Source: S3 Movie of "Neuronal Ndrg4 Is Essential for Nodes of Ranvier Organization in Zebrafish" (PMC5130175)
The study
The authors disrupt ndrg4, a gene expressed mainly in the nervous system and heart, using CRISPR mutants and morpholino knockdown in zebrafish, and examine the embryos' general condition and the peripheral nerve axons with their Schwann cells.

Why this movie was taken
It is part of the basic description of the knockdown animals. It shows a touch-evoked motility test on an ndrg4 morphant, that is, an embryo injected with a splice-blocking ndrg4 morpholino (0.6 pmol per embryo). The caption gives the age as 48 hours post fertilization, but the main text cites the touch-test movies for 3 days post fertilization, so the exact age is uncertain. Single greyscale view with no fluorescent marker, recorded at room temperature on a stereomicroscope with a camera. Touch tests of an uninjected wild type and of a mutant are in separate movies. Frame interval and scale are not stated, and no clock or scale bar is visible in the supplied frames.

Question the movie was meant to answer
How, if at all, does the ndrg4 morphant respond when it is touched?

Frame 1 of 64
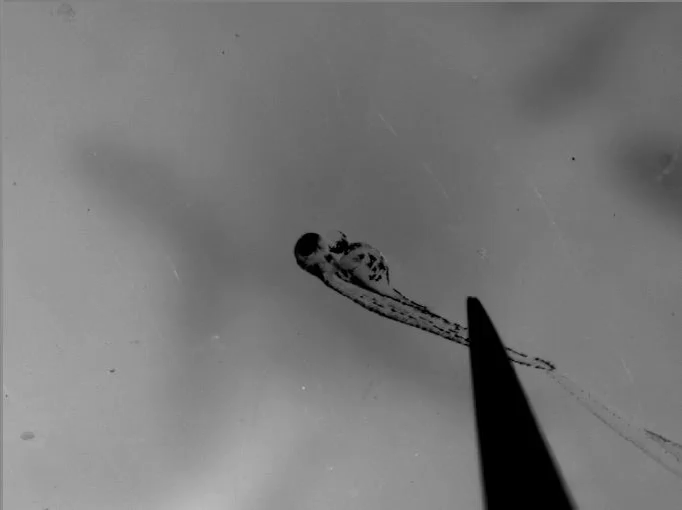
The touch-escape circuit is under test here, in a zebrafish embryo that lies still, with a gently curved, outstretched trunk and a tool crossing its tail. In wild-type embryos of this age, touch on the trunk or tail excites the endings of Rohon-Beard sensory neurons in the skin, while trigeminal neurons serve the head. Their signals pass through spinal interneurons, with hindbrain reticulospinal cells also engaged, to motor neurons whose axons release acetylcholine onto the segmented trunk muscle. Contraction on one side bends the body within milliseconds, and alternating contractions then drive swimming. Because ndrg4 is expressed in the nervous system, knockdown could weaken any link from sensing to contraction, and this test reads only the final output.

Development has reached the larval body plan: the eyes are densely pigmented, melanophores cover the yolk and line the trunk, and yolk remains, all compatible with either stated age. A pale bulge between head and yolk is probably the pericardial region, but whether it is swollen cannot be judged. The tool overlaps the tail in projection, so contact is not certain. The straight posture shows no escape bend yet, but one frame cannot separate rest, the moment before a response, and failure to respond.

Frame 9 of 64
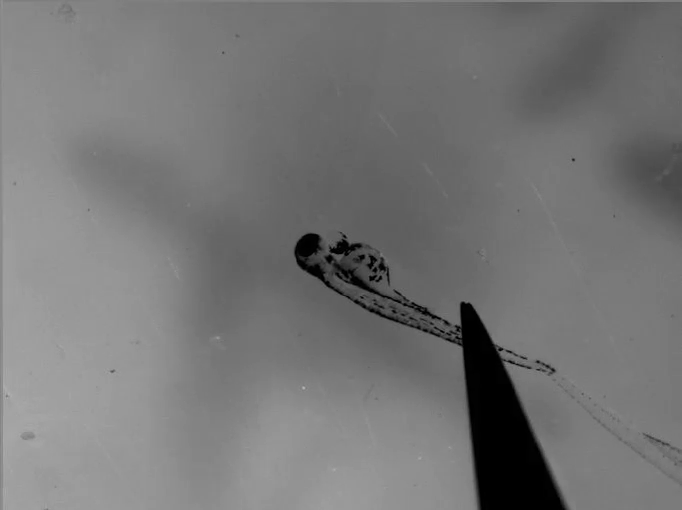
The morphant's trunk muscle produces no visible escape contraction in this interval: the head, yolk and trunk hold their position, and the gentle curve of the body is unchanged while the tool shifts slightly back and forth across the tail.

This stillness is not yet evidence of a failed reflex. The tail is not visibly pushed or dented as the tool moves, so the tool may be passing above or below it, or touching too lightly to excite the Rohon-Beard endings in the skin. If contact was made, the block could lie anywhere from sensory firing to muscle contraction. Because the frame interval is unknown, a millisecond bend that recovered between frames also cannot be fully excluded, although the embryo has not been displaced as it would be after swimming away.

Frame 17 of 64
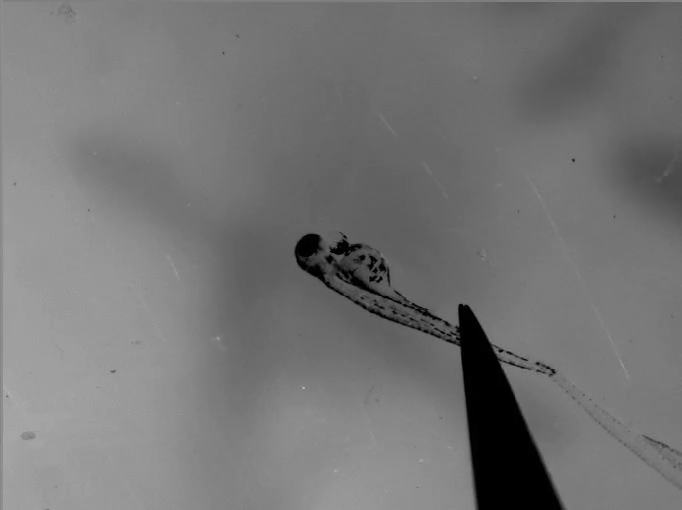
The morphant remains at rest, with no contraction visible along its trunk: head, yolk and body curve keep their position while the tool drifts by no more than about a quarter of its own tip width across the tail. The tail does not visibly bend or get carried along with it, so this interval still does not establish that the skin was firmly stimulated.

Rest in itself is not abnormal. In wild-type zebrafish, the spontaneous coiling of the first day has largely faded by 2 days, and embryos then lie quiet for long periods until something excites the swimming circuit. The continued stillness therefore fits an unstimulated embryo as well as one whose sensory, spinal or neuromuscular signalling is weakened by the knockdown. A heartbeat cannot be made out at this magnification, so the frames do not show how healthy the embryo is either. A clear push that displaces the tail would be the more telling test.

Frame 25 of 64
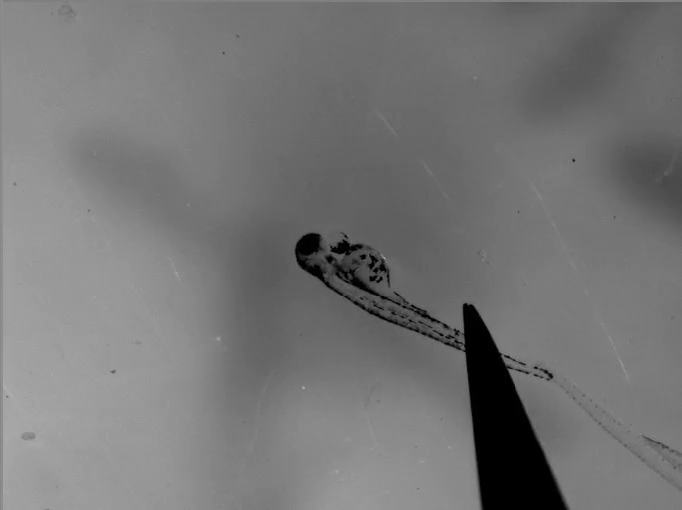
The morphant still produces no escape contraction, but its body now gives a first hint of outside force. Around a fixed head, the trunk swings about one degree toward the dorsal side; the shift grows toward the tail tip, where it is still less than the tail's own thickness, and it is held to the end of the interval.

The neighbouring animal's tail tip hardly shifts, so this is not a general movement of the view. An escape bend would curve much of the trunk strongly and then reverse, whereas here the curve does not deepen, so a small passive swing is more likely than muscle activity. The tool first slips ventrally across the tail without carrying it and then barely moves sideways as the tail shifts, so a simple sideways push does not fully explain the swing; pressure from above or slight water movement could. If the tool is pressing, Rohon-Beard endings in the tail skin are probably being deformed, but so gently that even a healthy embryo might not respond. These frames cannot tell weak sensation from failed spinal, motor-nerve or muscle output.

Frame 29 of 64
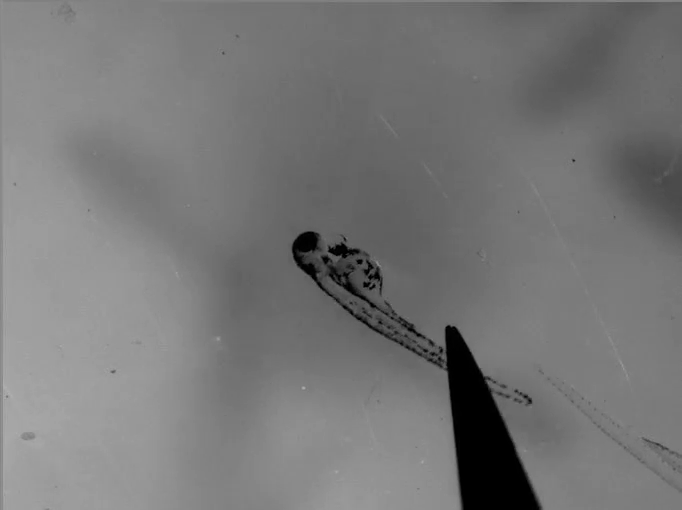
The tool now clearly pushes the morphant, and its trunk muscle still makes no visible escape contraction. The tail moves dorsally about as far as the tool does, mostly late in the interval, while the trunk swings around a nearly fixed head and the yolk turns slightly with it. The surroundings stay put, so this is not a shift of the dish, and it supports the earlier suspicion of contact over water movement.

The swing follows the tool, and the tail beyond it only trails a little, as a passively dragged body would. A C-bend would instead curl the trunk strongly, then reverse. The skin is probably being deformed enough to load Rohon-Beard endings, which in other zebrafish work use the mechanosensitive channel Piezo2b. Absence of a bend therefore counts more strongly against a normal reflex, although a slow push can be a weaker stimulus than a brisk poke. Sensory, spinal, motor-nerve or muscle failure would all look alike here.

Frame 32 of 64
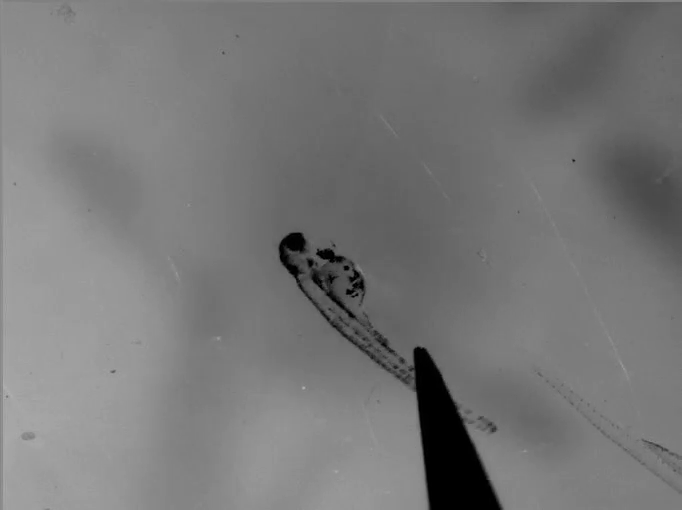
The morphant's body is still being carried rather than swimming. As the tool sweeps further dorsally, the tail travels with it in the same direction and by a similar distance, and the trunk swings about eight degrees more. The head and yolk now shift too, the head by about half an eye-width, so it is no longer a pivot and the whole animal slides while keeping its gentle curve. It also seems to roll a little about its long axis: the dark eye outline shrinks by about a fifth, probably because the two eyes come closer into line.

The load now reaches the whole trunk, so more Rohon-Beard endings are probably stimulated, yet no deep bend or alternating tail beat appears. The pigment rows of the tail and hind trunk smear late on, roughly along the direction of carriage, while the tool's edge stays fairly sharp. The smear's single direction fits motion better than loss of focus. It probably reflects drag, but because the tail blurs more than the tool, a weak, brief twitch cannot be excluded. Even so, an effective escape has not occurred. Whether sensation, spinal drive, motor axons or muscle limits it remains open.

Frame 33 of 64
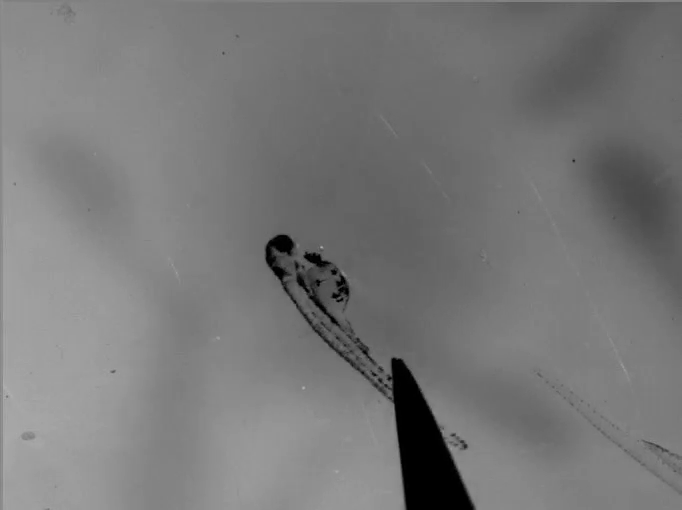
The morphant's body is again carried dorsally by the tool, with no escape contraction visible in its trunk muscle. Displacement grows steadily along the body: the head shifts by roughly half an eye-width, the yolk slightly more, and the tail tip nearly three times as far as the head, about a third farther than the tool. The animal therefore slides and swings about five degrees as a nearly rigid rod, keeping its length and gentle curve. The notochord, whose pressurised cells and sheath stiffen the axis, probably holds this shape without muscle activity. An escape bend would instead curl the trunk and bring head and tail closer together.

The pigment rows near the tool and tail tip are crisp again, with no residual bend, which favours drag for the earlier smear, though a very brief twitch remains possible. Repeated loading of the tail skin without an escape strengthens the case for a weak touch response, but does not locate the fault.

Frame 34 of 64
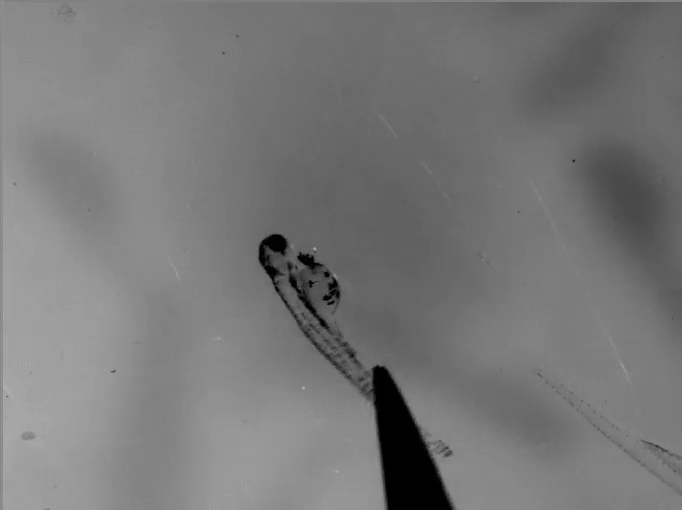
The morphant still makes no visible escape contraction; the tool carries it dorsally again. The tail tip moves about as far as the tool and the head well under half as far, so the body swings by another two degrees or so while keeping its length and gentle curve. Active swimming would add a bend of its own that the tool's path does not explain.

The pigment rows blur again, and the blur grows from a fairly crisp head and yolk toward the tail, just as the displacement does. That match supports the drag explanation for the earlier smear, although a weak twitch could still hide in it.

In other work on tadpoles and fish, Rohon-Beard endings fire mainly at the onset of touch and adapt quickly. This continued drag may therefore excite them less than the first push, so each further moment of stillness adds only modestly to the case for a weak touch response. Where any fault lies remains open.

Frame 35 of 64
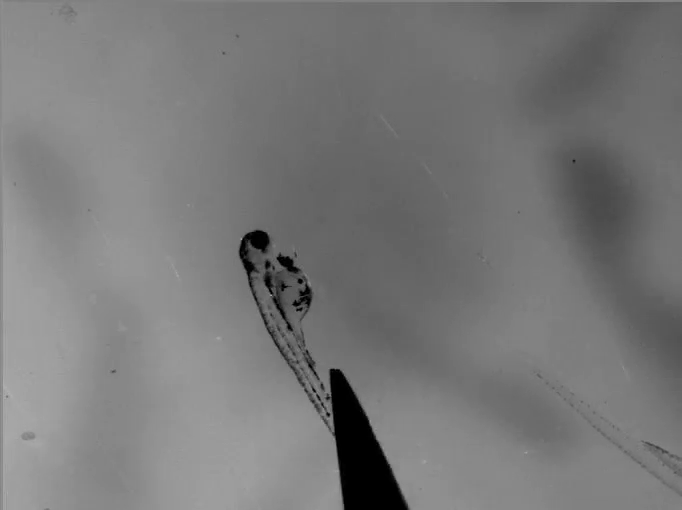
The morphant is swung further by the tool, in the largest step so far, and still makes no visible escape contraction. The head shifts dorsally by nearly an eye-width, while the yolk moves farther and the tool farther still. Head, yolk and trunk turn together by roughly ten degrees, as passive rotation predicts, whereas an escape bend would change the angle between head and trunk. The tail tip now lies behind the tool, so a bend confined to it cannot be ruled out.

Trunk pigment rows are crisp again with no residual bend, further favouring drag for the earlier blur.

Such a sweep through water could also deflect lateral-line hair cells, adding a second sensory drive. In other zebrafish work these cells are only starting to mature at 2 days and more are functional by 3, so this depends on the uncertain age. The lack of an effective escape still does not separate sensory, spinal, motor-nerve and muscle faults.

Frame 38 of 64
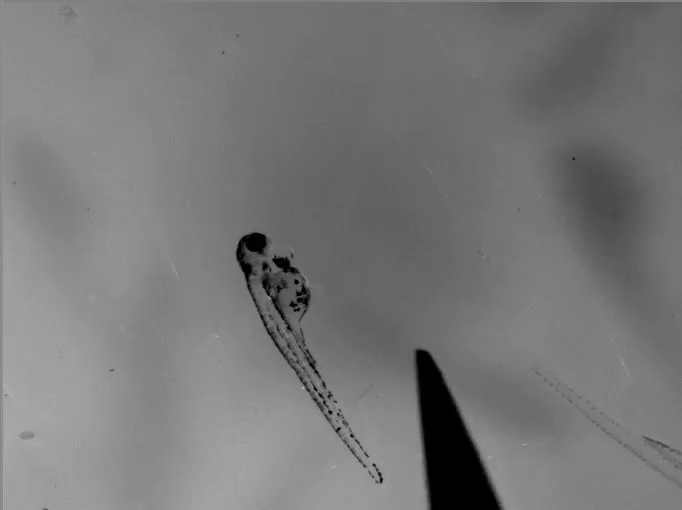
The morphant's trunk stops being carried once the tool leaves it, and its muscle still drives no escape. As the tool withdraws ventrally, away from the tail, the trunk only swings back with it by two or three degrees, the head settles by about a fifth of an eye-width, and the eye outline starts to widen as the body begins to roll back. This small return, in the tool's direction and without any bend, looks like passive settling or water drawn after the tool. The earlier sweep was therefore passive transport. A body this small, if muscle adds no thrust, loses its momentum to water drag almost at once, so it does not coast on.

The tail is now uncovered to its tip. It is straight and tapering, with orderly pigment rows, so the bend I could not exclude behind the tool, if it occurred, did not persist. Gross axial curvature is thus an unlikely obstacle to swimming.

A healthy touch response usually outlasts the contact, because spinal circuits sustain alternating bursts after the sensory input ends. In this study's wild-type film, touched larvae dart away and often leave the view. No such bout appears here, which strengthens the case for a weak or absent response, though a very brief twitch could be missed and the failing link remains unknown.

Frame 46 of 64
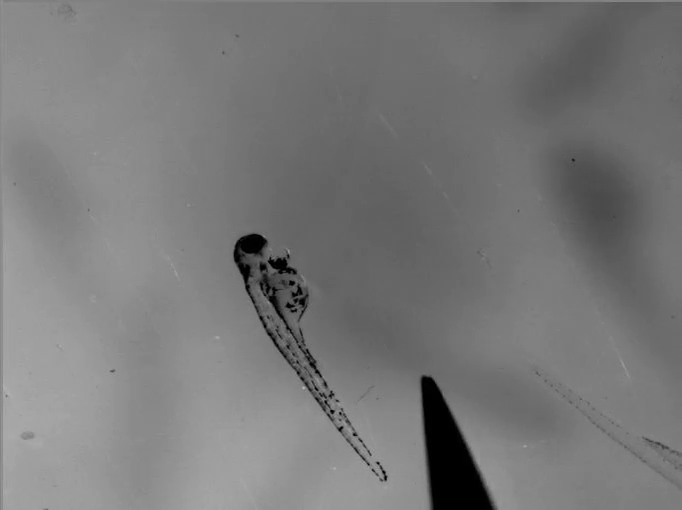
The morphant stays at rest after contact has ended, and its trunk muscle starts no delayed swimming. Head and tail shift in opposite directions by only a fraction of an eye-width. The body thus turns about two degrees more about its middle, with the tail coming slightly ventrally, while its gentle curve is kept. Most of this comes early, while the tool is still retreating, and it fades although the tool later drifts partway back. The eye's outline meanwhile grows by about a quarter, mostly by lengthening, so the body is probably rolling back about its long axis after the drag. Both movements are slow and bring no bend, so they are probably passive, from water drawn after the tool or from the body settling. Another animal's tail nearby hardly moves, so the dish has not shifted.

In healthy zebrafish, touch usually triggers escape within tens of milliseconds, so a late start would be unusual, and this quiet adds only modestly to the case for a weak response. Lying on the side is not itself a sign of paralysis, since wild-type embryos commonly rest this way before the swim bladder inflates. A brisk second touch would be more informative than further waiting.

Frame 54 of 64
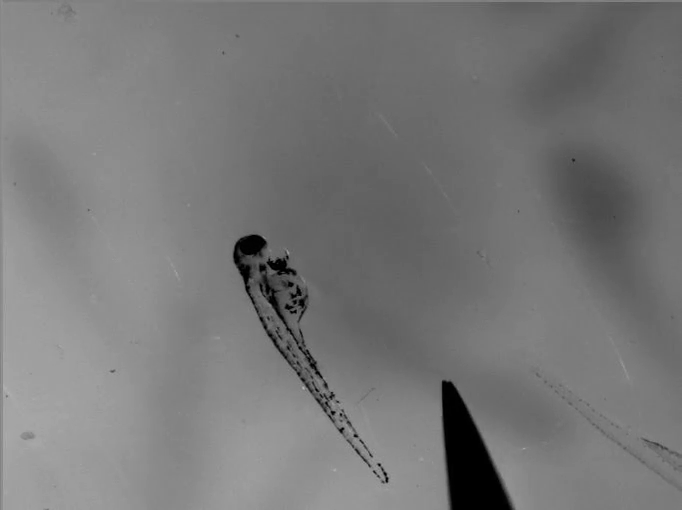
The morphant has settled back into complete rest, and its trunk muscle produces neither a delayed escape nor a spontaneous movement. Head, yolk, trunk curve and pigment rows hold their places; any shift of the tail tip is too small to read as muscle activity. The tool moves a little farther ventrally, mostly late in the interval, without touching the animal.

The slow turn seen earlier has stopped, which fits passive settling or water drawn after the tool better than weak muscle activity. With no new contact, this quiet says little more about the touch reflex, since a healthy embryo would also lie still now.

A spontaneous twitch would have been informative, because it would show that motor neurons and muscle can still work and turn suspicion toward sensing or its relay. None is visible, so the fault, if there is one, could still lie anywhere from skin endings to muscle.

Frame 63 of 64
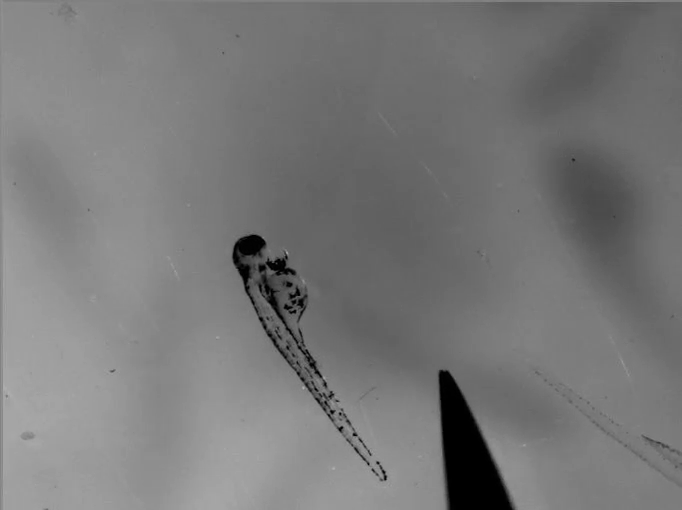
The morphant stays at rest through almost the end of the movie, and its trunk muscle makes no late escape or spontaneous twitch. Head, yolk and body curve hold their places, and the tail tip shifts by no more than a slight drift, while the tool wavers away and back on the ventral side without touching.

Overall, the movie shows an animal that was clearly pushed and carried, yet made no visible escape bend or swimming bout. In the study's wild-type film, several larvae touched in the same way swim off, while in its mutant film most prodded larvae stay in place. The comparison supports a weak or absent touch response in this morphant, but its push was slow and came from one animal, so matched stimuli to many animals are still needed.

The cause remains open. A peripheral nerve defect is one possibility, but in other zebrafish work Rohon-Beard skin endings are unmyelinated and nerve myelin is only beginning to form around 3 days, so missing myelin alone would probably not silence the reflex. Poor heart function, general ill health or morpholino toxicity could also suppress it.

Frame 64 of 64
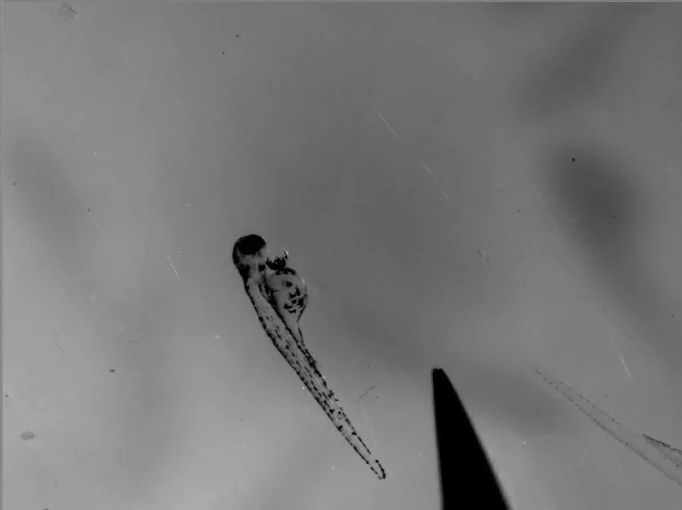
The morphant ends the movie at rest, with no contraction visible in its trunk muscle. Head, yolk and body curve hold their places, and any shift at the tail tip is too small to read as muscle activity. The tool moves slightly back toward the tail from the ventral side but stays clear of it, so the skin endings receive no new touch and the reflex is not tested again.

The conclusion therefore still rests on the one slow push, after which neither an escape nor delayed swimming was visible. It remains unknown whether this animal can contract its trunk at all. Stimulating the motor neurons or muscle directly would help: a strong contraction would point to a fault in sensing or spinal relay, while none would point to the nerve-muscle junction or the muscle itself.

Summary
In healthy zebrafish embryos, touch on the tail excites Rohon-Beard endings in the skin. Spinal and hindbrain circuits then drive motor neurons, and the trunk muscle bends the body and swims. Only this final output can be seen here. Times are frame numbers because the interval is unknown, and many frames repeat the one before, leaving 38 distinct images.

The morphant lay still through frames 1–17 with the tool across its tail, contact uncertain. A one-degree swing of the trunk by frame 25, while the tool barely moved sideways, gave the first hint of outside force. The push was clear by frame 29, and through frames 32–35 the tool carried and swung the animal while it kept its gentle curve. The body also seemed to roll slightly about its long axis. The tool left by frame 38, by which time the animal had turned about 35 degrees from its start. It then swung and rolled back slightly, probably passively, before resting to frame 64. No escape bend, tail beating or spontaneous twitch was visible.

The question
The morphant shows no visible active response: it is displaced by the tool but does not escape. The movie answers this clearly for effective swimming and partly for the reflex itself. Frames 29–35 show it pushed and carried without a deep bend, and frames 38–64 show no swimming afterward. Pigment blur in frames 32 and 34 could hide a brief, weak twitch, and the push was slow. In frame 34 the tool's edge blurs too, which favours drag; in frame 32 it stays fairly sharp.

The study's wild-type film gives the contrast: at least six touched larvae swim away, several out of view, although that film also captures few distinct images. In its mutant film most prodded larvae stay in place, but one bends strongly on the spot after a touch. So trunk muscle can contract in at least one mutant; the morphant's was not tested.

One animal cannot show how common this is or that ndrg4 loss causes it. Nor does the movie separate faults in sensation, spinal drive, motor axons or muscle from general illness or morpholino toxicity. Calibrated touches to matched groups are needed.

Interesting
1. A pale bulge lies between head and yolk. It could be pericardial swelling from poor heart function, which might weaken the animal. Confidence is low, because a normal pericardium is possible. High-magnification video of heartbeat and blood flow, scored against motility, would test this.

2. The body kept its curve while dragged, so the notochord and axial tissues probably give normal passive stiffness; resting muscle tone could contribute. Confidence is moderate for preserved shape and low for its source. Comparing bending under a calibrated push in morphants, wild types and anaesthetised wild types would help, with direct muscle stimulation testing contractility.

3. A neighbouring animal's tail, first abutting the morphant's tail tip, makes no visible escape as the morphant is dragged away. It was probably just unstimulated: in the wild-type film, a larva lying across a sibling's tail stays put when that sibling flees, and swims only when touched itself. Confidence is moderate, since the neighbour's genotype is unknown and most of it lies out of view. Calibrated touches to many identified siblings, filmed at high speed, would test this.

